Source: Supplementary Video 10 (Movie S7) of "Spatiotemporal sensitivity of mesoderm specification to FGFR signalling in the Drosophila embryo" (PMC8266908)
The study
The authors built Opto-htl, a light-activated version of the Drosophila FGF receptor Heartless (membrane-anchored receptor cytoplasmic domain fused to CRY2-mCherry, clustered by 488 nm light). They express it in the embryonic mesoderm and vary the dose, place and timing of light to test what the pathway does in heart and muscle formation.

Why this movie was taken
It is the non-activated comparison. A living twi::Gal4>hand::GFP; Opto-htl embryo was kept in the dark until stage 13, then imaged until stage 16. Green is hand::GFP, which the paper says is expressed from stage 13 in all heart cells and the adjacent visceral mesoderm. Red is not explained in the legend; it is probably the mCherry tag of Opto-htl (561 nm channel). One panel; probably light-sheet imaging, as for the companion movies. Viewing side, frame interval and scale are not stated. Imaging GFP itself uses 488 nm light.

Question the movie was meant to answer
How do the GFP-labelled heart cells move and become arranged between stages 13 and 16 when Opto-htl was not light-activated beforehand?

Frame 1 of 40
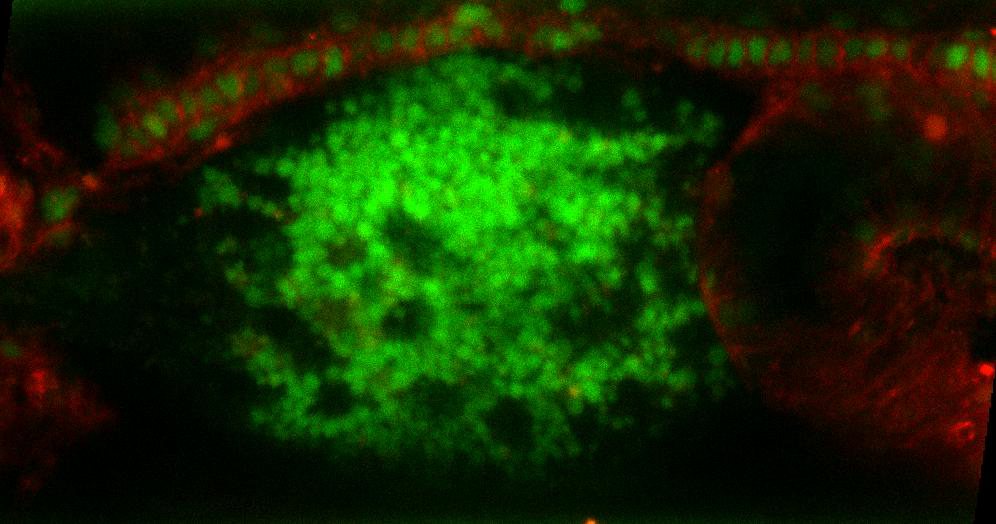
The Drosophila heart forms from two bilateral rows of mesodermal cells, cardioblasts that will build the tube and pericardial cells beside them. In normal embryos these rows travel dorsally with the closing epidermis, meet their partners at the midline and enclose a lumen. Earlier, FGF signalling through Heartless spreads the mesoderm dorsally, where it can receive cardiac-inducing signals. Here twi::Gal4 places Opto-htl in the mesoderm, but darkness should have left its cytoplasmic domains unclustered during that specification window. The embryo therefore tests whether dark receptor leaves heart assembly intact, although the 488 nm light used for GFP may activate it from now on.

At the start, mesodermal cells already form a narrow, ordered band along one flank: closely spaced hand::GFP nuclei sit within cells outlined by probable Opto-htl-mCherry, consistent with its membrane anchor. The band may be cardiac cells, visceral mesoderm or both, since hand::GFP marks each. No matching opposite row is visible, so midline assembly cannot be judged yet. The brilliant granular mass inside is probably autofluorescent yolk, not heart tissue, and the rounded mCherry-outlined structure at one end is probably gut wrapped in mesoderm.

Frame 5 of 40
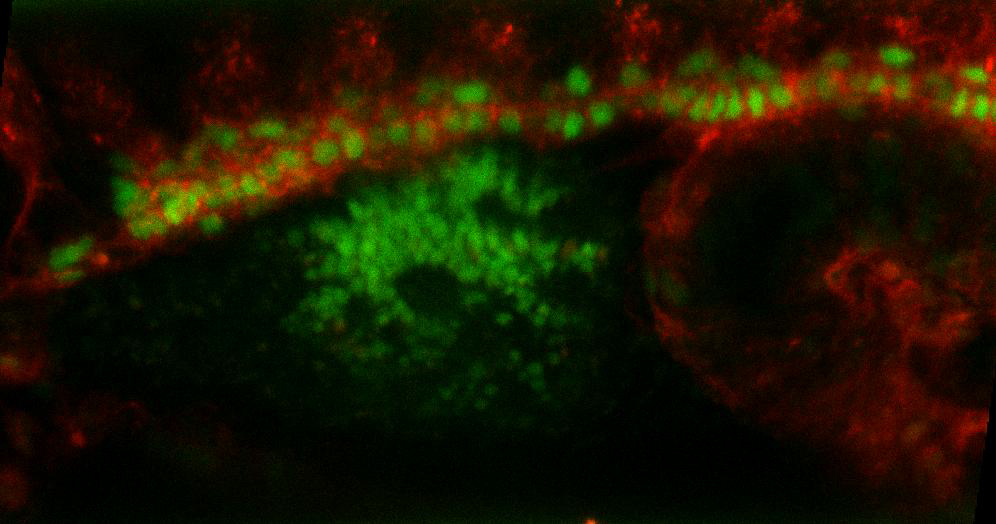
The band is advancing as a connected sheet toward the embryo's interior, probably the dorsal midline if this is a dorsal view. Over these frames it shifts steadily by several nuclear widths, with neighbours keeping their order, and it also closes in on the gut-like structure, so whole-embryo drift alone does not explain the movement. The hand::GFP nuclei also brighten, consistent with reporter building up after stage 13, although a better-focused plane would add to this.

The band now resolves into a compact inner file with scattered nuclei on its outer side. That fits cardioblasts leading and pericardial cells trailing, which makes a cardiac identity more likely than visceral mesoderm alone. Farther out, regularly repeated mCherry-rich patches appear, probably segmental body-wall muscle mesoderm entering the plane.

The yolk's visible area shrinks and dims, more likely because it is sinking or being covered by midgut than because it is rapidly consumed. No opposing heart row is visible yet.

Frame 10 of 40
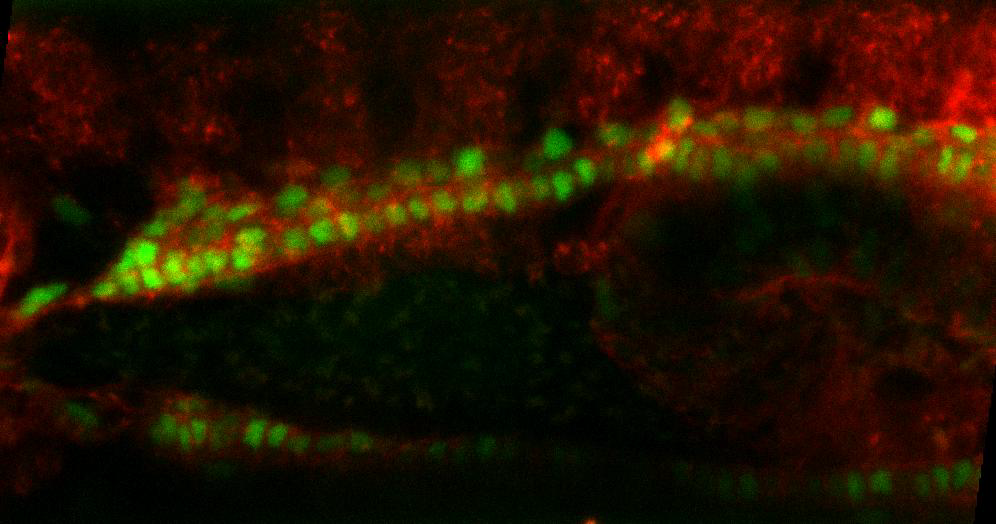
The two halves of the heart are now converging: the second hand::GFP row comes into view along the opposite flank, and its visible part edges inward while the first row advances several more nuclear widths. Opposite movements are hard to explain by embryo drift alone and support a dorsal view. The second row's gradual brightening probably reflects entry into the focal plane more than new expression, so the unequal visibility is not evidence of delayed heart formation.

In the first row, the inner nuclei settle into a more regular single file, separated by mCherry-rich membrane from a looser outer file. This strengthens the cardioblast and pericardial assignment and suggests that neighbours adjust their packing while travelling together, probably held by adhesion. One end remains a multilayered cluster, perhaps lymph gland beside the anterior aorta, since Hand also marks that tissue.

Between the rows, the bright yolk fades as mCherry-positive tissue appears beneath the first row, consistent with midgut and its visceral mesoderm covering it, or a focal shift.

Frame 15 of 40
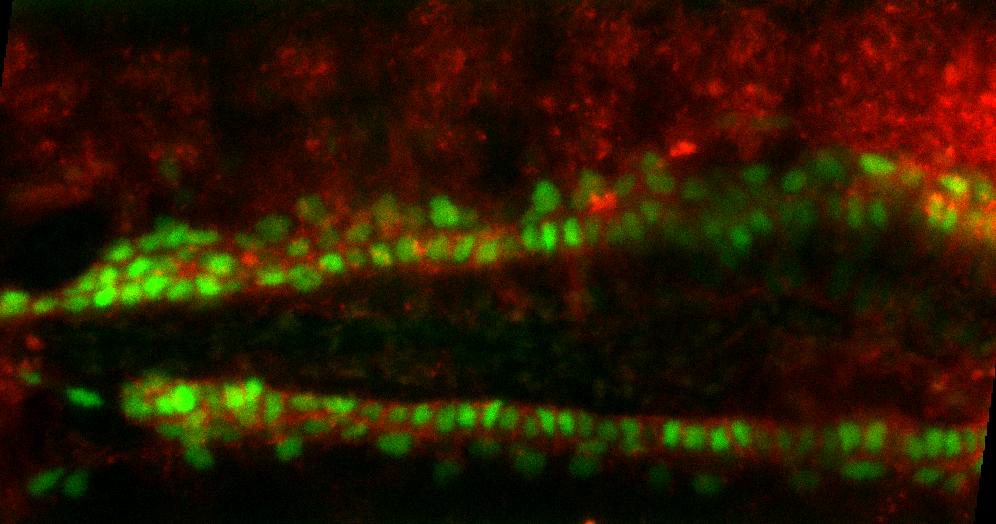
Both heart rows are now advancing on the midline as intact sheets. The gap between them has narrowed by roughly a third along most of their length, steadily and with no cells breaking ahead. The second row resolves into a nearly continuous file of closely packed nuclei with looser nuclei on its outer side. This mirrors the first row and supports the cardioblast and pericardial assignments. Brighter groups of nuclei alternate with dimmer ones in places, perhaps reflecting segmental cardioblast subtypes, though depth could contribute.

Both rows carry a multilayered cluster at the same end, which strengthens the lymph gland and anterior aorta reading. The first row's cluster flattens and lengthens, and nuclei now fill the thin strand that linked it to a lone cell ahead, probably as cells rearrange along the forming aorta. Behind the clusters, both rows also slide forward by about a nuclear width in their front half and less at the rear. The first row's body wall moves forward too, so the heart is probably carried with its surroundings.

Over the gut, the first row's inner file looks dim and blurred but stays continuous with sharper neighbours, so its cardioblasts are more likely out of focus than disordered. Fainter nuclei deeper in the gut wall fit visceral mesoderm. The rows have not yet met.

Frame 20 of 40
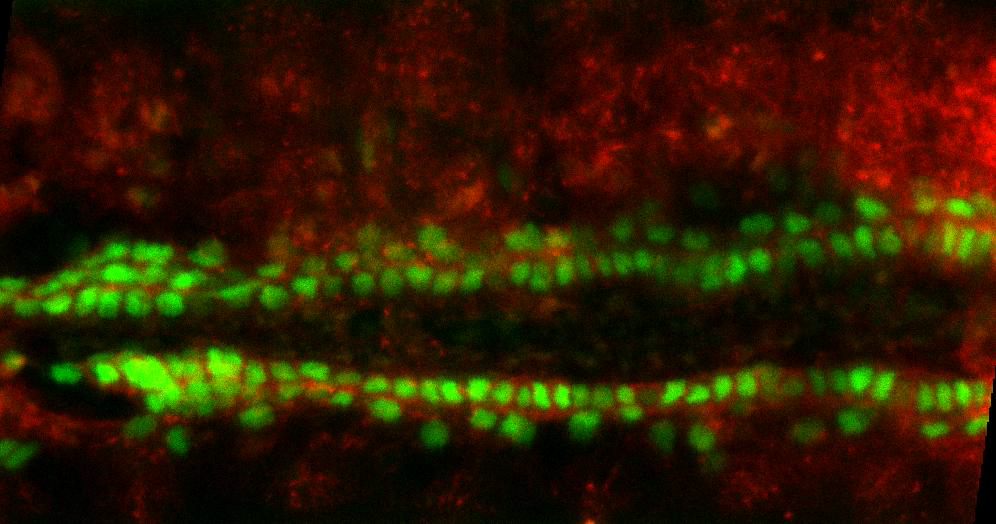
The two heart rows keep converging as intact sheets, and the gap shrinks by about another third along its length. The cluster-bearing end is nearest contact, but the other end closes more distance, so the rows splay less, although the rear gap is still about twice the front one. The steady advance fits cells carried by dorsal closure with added cardioblast migration, though the movie cannot separate these contributions. Both rows also keep sliding forward, by a nuclear width or more at the front and hardly at all at the rear, so they are being drawn out lengthwise.

The first row's far half now resolves into a single inner file with looser nuclei outside it, as in the rest of the heart.

The second row's cluster extends a tapered tip that nearly reaches its lone leading cell, as the first row's did earlier, probably building the aorta's front. The cluster does most of the approaching, as the lone cell advances less. Just behind the first row's cluster, a thin, elongated nucleus bridges a sparse stretch, perhaps under tension along the row.

Small mCherry-bright bodies that shift and change shape nearby may be migrating hemocytes, which are also mesodermal.

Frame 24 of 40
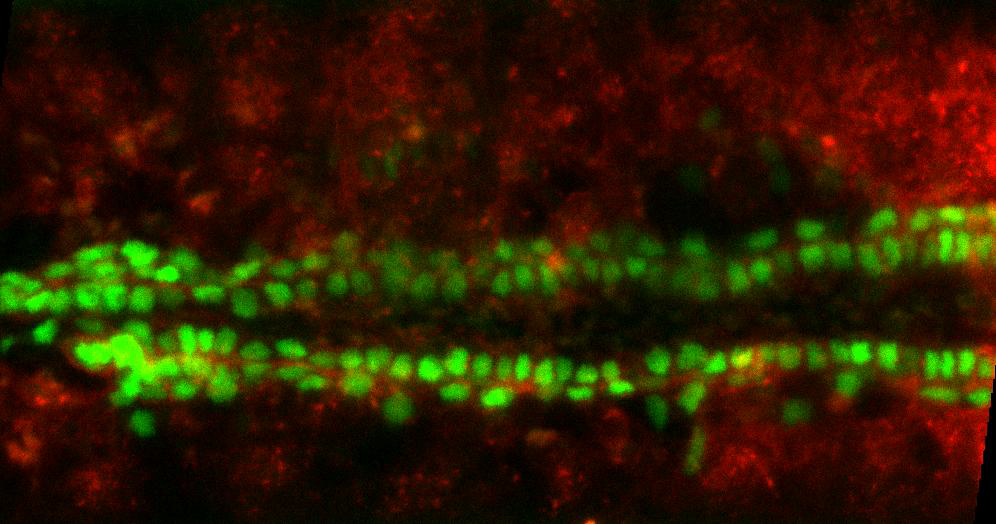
The two rows are still closing as intact sheets, with the gap down by about a quarter more, now mostly through the second row's advance, though slight embryo rolling could exaggerate that asymmetry. At the cluster-bearing end, facing cells are within about one nuclear width, without clear contact. The front halves of both rows also shift about a nuclear width toward that end while their rears barely move, so the heart is being drawn out forward. The mCherry-positive body wall beside them shows the same graded shift, so this lengthening probably belongs to the whole dorsal side rather than to heart cells crawling on their own.

The second row's lone leading cell briefly joins the cluster's tip, then parts from it and moves toward the midline; overlap in depth could mimic the joining. Dimmer nuclei appear inside the bright cluster, roughly in line with that cell. An inner aortic file is probably becoming distinct from lymph gland, so the tip I read as building the aorta may instead be lymph gland.

Pericardial cells draw closer behind the second row's cardioblasts. The first row's stretched nucleus shortens as its gap fills, consistent with strain easing.

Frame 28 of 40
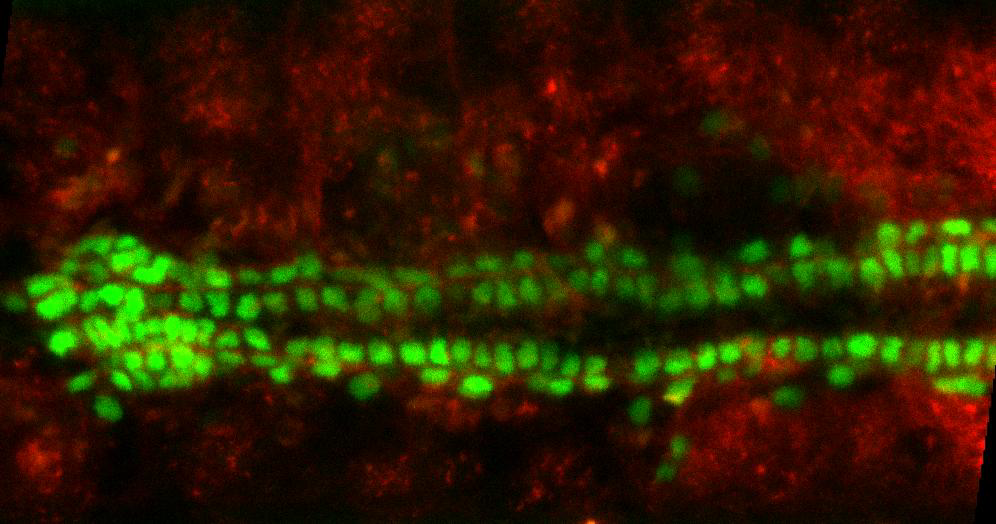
The heart halves begin to join at the front: inner cells of the two rows close the seam beside the clusters until their nuclei nearly touch, the first probable midline contact. Behind it the gap has narrowed by roughly a third at mid-length and about a fifth at the rear, yet the rows approach by about the same distance, roughly one nuclear width, all along. The front therefore meets first mainly because the gap was already narrower there, without needing a faster zipper at the front.

Behind the clusters both rows keep sliding forward, by about a nuclear width or more in the front half and hardly at all at the rear, again with the body wall. Only the first row's leading cells draw back and compact. The two fronts thus come into register, perhaps through adhesion between facing cardioblasts. The second row's tapered tip stretches to meet its lone leading cell, then a rounded nucleus sits at its end, though which cell it is remains unclear. Its tangled cluster resolves into layered files, supporting separation of aortic cells from probable lymph gland.

Lateral to this row, an elongated hand::GFP signal resolves into two nuclei. They were already separate shortly before frame 24, so these are overlapping neighbours parting again, not a division.

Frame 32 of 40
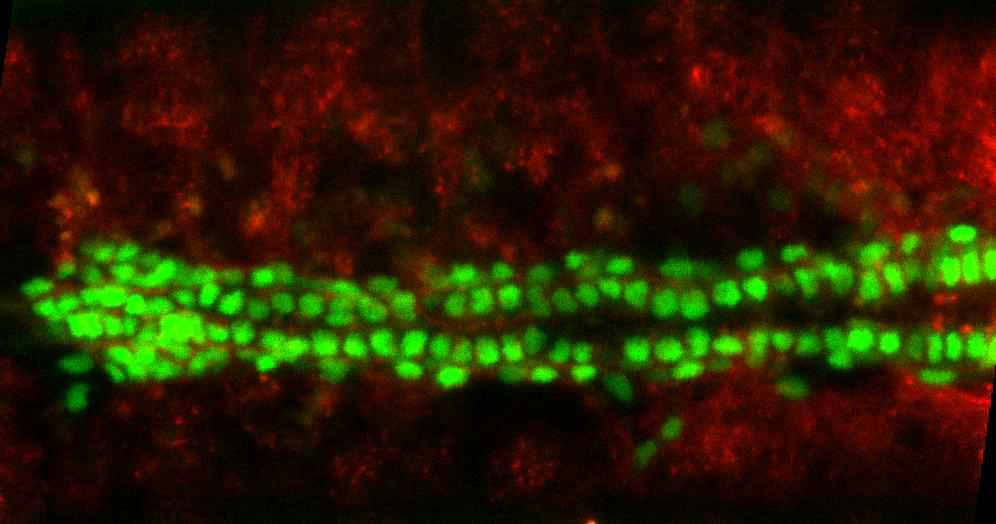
The heart's front is consolidating while its remaining open length closes behind. The inner files of both rows now run side by side between the clusters, with outer cells flanking them. The second row's rounded leading nucleus stretches, merges with its inner file and stays joined, supporting an aortic rather than lymph gland identity, while a pair of first-row nuclei remains just ahead. Along the open length, facing nuclei draw closer by about two thirds of a nuclear width everywhere. The visible space therefore shrinks by a third or more toward the front and middle but much less at the rear, where it began wider. Membrane contact cannot be resolved, and some remaining space is cytoplasm.

Both rows still slide forward by about a nuclear width in their front half, with little movement at the rear. The gaps in each file travel forward too, so neighbours mostly keep their order, probably held by adhesion. The body wall beside the heart moves forward by as much or more with the same gradient, so the heart is probably being stretched along with its surroundings rather than advancing over them.

Small mCherry-bright bodies between the rear rows may be hemocytes.

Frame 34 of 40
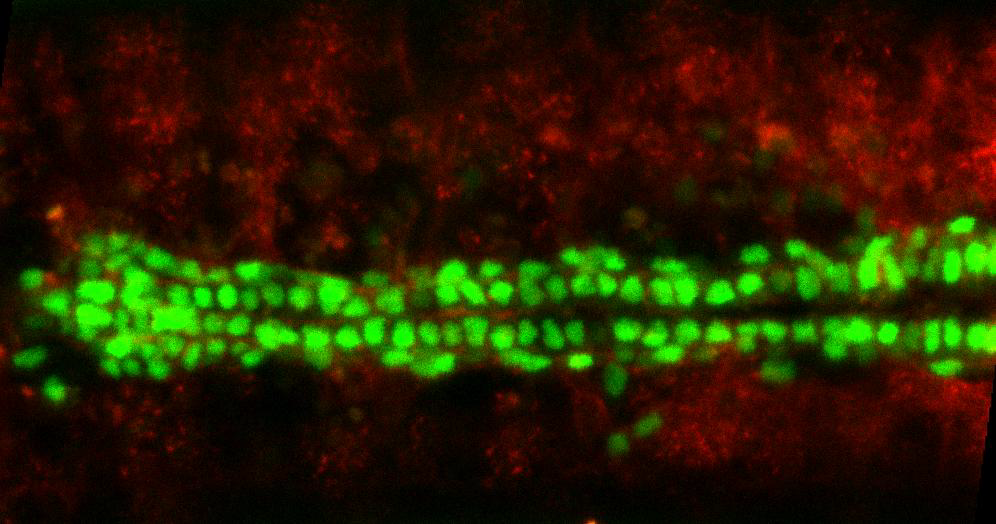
The heart is sealing along its middle, and its two inner files are straightening into parallel partners. Where facing nuclei had bowed apart at mid-length, the space between them narrows by roughly a third, while already close neighbours and the rear change little. In the front half, the mCherry signal between the files condenses into a thinner, clearer line, as expected if opposing cardioblast membranes are meeting, though a lumen cannot be resolved. Both rows also shift sideways together, so part of their apparent advance is embryo movement.

Forward sliding continues, again strongest at the front and shared with the body wall. The two lateral nuclei noted earlier move forward about a nuclear width with unchanged spacing, as neighbours carried by the same tissue would. Beside the front cluster, two outlying hand::GFP cells move forward as well. They may be wing heart precursors, pericardial cells that in other embryos detach and migrate anteriorly [PMC5825839], but no marker here identifies them. The nuclei set apart at the tip are the first row's leading pair, while the second row's leading nucleus stays joined to its inner file. The small mCherry-bright bodies between the rear rows disappear, probably by leaving the focal plane.

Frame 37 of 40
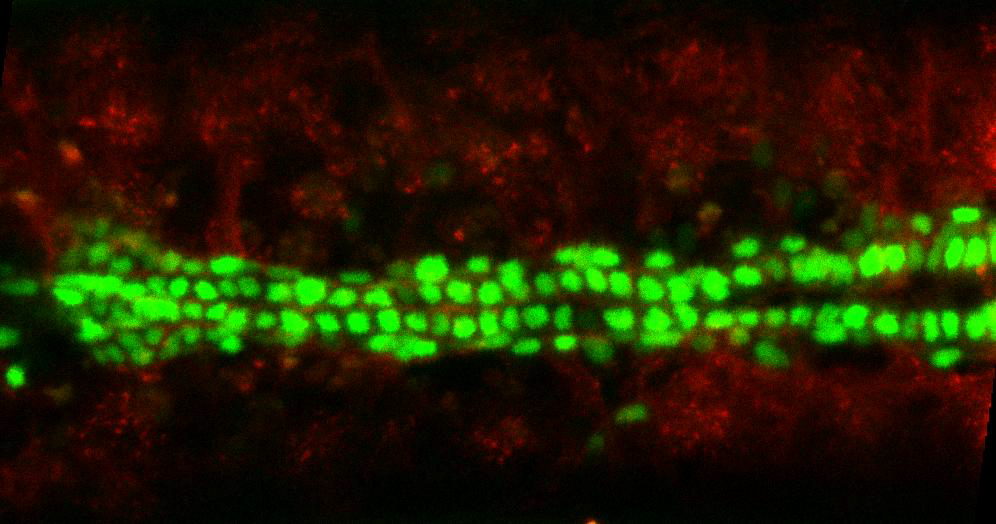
The heart's front is being drawn out while its middle keeps sealing. Inner nuclei at the tip go from rounded blocks to long profiles aligned with the heart axis, and one stretches ahead toward the first row's leading cells, consistent with aortic cells elongating or intercalating. The layered outer cells there dim and blur while the inner files stay sharp, as if probable lymph gland now lies at another depth. Forward sliding again peaks at the front and is nearly absent at the rear, and the body wall shares it.

At mid-length, the distance between facing nuclei falls by roughly a quarter, leaving a thin mCherry-lined seam. The rear narrows far less; its two rows mainly shift sideways together, so much of that movement is embryo drift.

An mCherry-positive strut from the body wall ends with a flared base on a bright outer heart nucleus. It could be an alary muscle; these muscles join the heart through the matrix around pericardial cells [PMC10822924]. Strut and outer nucleus move forward together, slightly ahead of the inner file. That fits attachment, but the whole body wall is moving the same way, so shared motion alone does not prove it. The two lateral nuclei move slightly apart and one dims, probably as it leaves the focal plane.

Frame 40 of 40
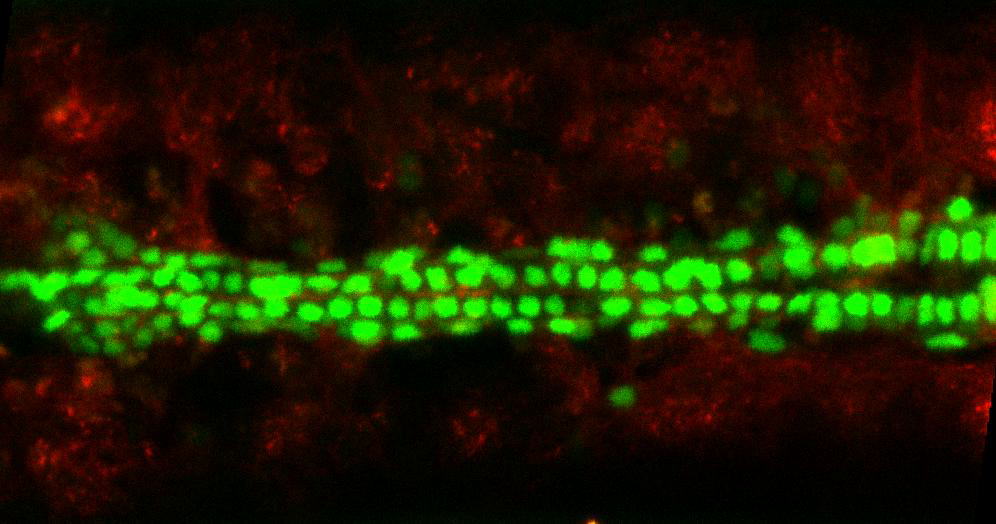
The heart ends the movie as two nearly parallel inner files, with closure continuing toward the rear. Spacing between facing nuclei barely changes at mid-length, so apposition there has probably levelled off, while the stretch just behind it closes to a similar seam. The open rear narrows by only about a tenth to a seventh, as the second row advances slightly more. Much of the shared sideways shift is embryo drift.

At the front, cells still slide forward by about a nuclear width and the rear hardly at all, with the body wall moving the same way. The inner file's stretched tip becomes continuous with an elongated cell ahead, consistent with the aorta extending by joining or intercalating cells, though overlap in depth could mimic this. The mCherry-positive strut still travels forward beside the same outer nucleus, which is compatible with a probable alary muscle attached there or with both being carried by the same tissue. One of the paired lateral nuclei fades from view, probably by leaving the focal plane.

Ordered assembly without prior activation suggests dark Opto-htl does not block heart formation, although imaging light may have activated it later, and lumen formation is not shown.

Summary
The Drosophila heart is built from two bilateral sheets of mesoderm that meet at the dorsal midline. The frame interval is not given, so times are frame numbers spanning the stated stages 13 to 16. At frame 1, one hand::GFP row is visible beside bright, probably autofluorescent yolk; the second appears by frame 10. By frame 15 each row has an inner file, probably cardioblasts, with looser probable pericardial cells outside and a multilayered front cluster, perhaps lymph gland beside the aorta. The rows converge as intact sheets, probably carried by dorsal closure plus cardioblast migration. Facing front cells lie about one nuclear width apart at frame 24 and nearly touch by frame 28. The middle closes through frames 28 to 37 and then levels off, while the rear is still open at frame 40. From frame 10 onward, both rows also slide forward, most strongly at the front, so the heart lengthens as it closes. The body wall beside it shifts in the same graded way. Neighbours mostly keep their order, probably through adhesion.

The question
Without prior activation, the heart cells move toward the midline as two coherent rows, with inner files leading and outer cells trailing, and become two nearly parallel inner files flanked by outer cells. The front meets first and the rear last. From frame 24 to 32 the open rows approach by similar distances along their length, so this order mainly reflects a gap that was already narrower at the front. Frames 10 to 24 show convergence, 28 to 37 apposition, and 40 the final arrangement. The paper's hand::GFP embryo without Opto-htl also brings two rows together with a clustered front, so the overall layout looks similar. The movie answers the question clearly for row movement and order, but only partly for completed assembly: the rear stays open, and neither membrane contact nor a lumen is resolved. It suggests that dark Opto-htl permits ordered assembly. It cannot by itself establish normality or show what activation changes, and GFP imaging may have activated the receptor after stage 13.

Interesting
First, both rows slide forward most at the front and hardly at all at the rear (frames 10 to 40), and the adjacent body wall does the same, by as much or more. The heart may therefore be stretched passively with the dorsal tissue, rather than lengthening by its own crawling or intercalation. I am confident of the shared, graded movement, but not of its cause. Tracking heart and epidermis together, then laser-cutting between them, would test this.

Second, lone cells ahead of the clusters appear to join and leave the tips, and by frame 40 the inner file is continuous with an elongated cell. They could guide or extend the aorta. Two other outlying cells move forward out of view and may instead be wing heart precursors, which detach and migrate anteriorly in other embryos [PMC5825839]. Confidence is low, because overlap in depth could mimic joining. Volumetric imaging with aortic, lymph gland and Eve markers, followed by ablation of these cells, would help.

Third, an mCherry-positive strut from the body wall ends on an outer heart nucleus and travels forward with it (frames 34 to 40). It may be an alary muscle, which in other work attaches to the matrix around pericardial cells [PMC10822924]. Confidence is low to moderate for both attachment and identity, because the whole body wall moves the same way. An alary muscle marker and severing the strut would test both.

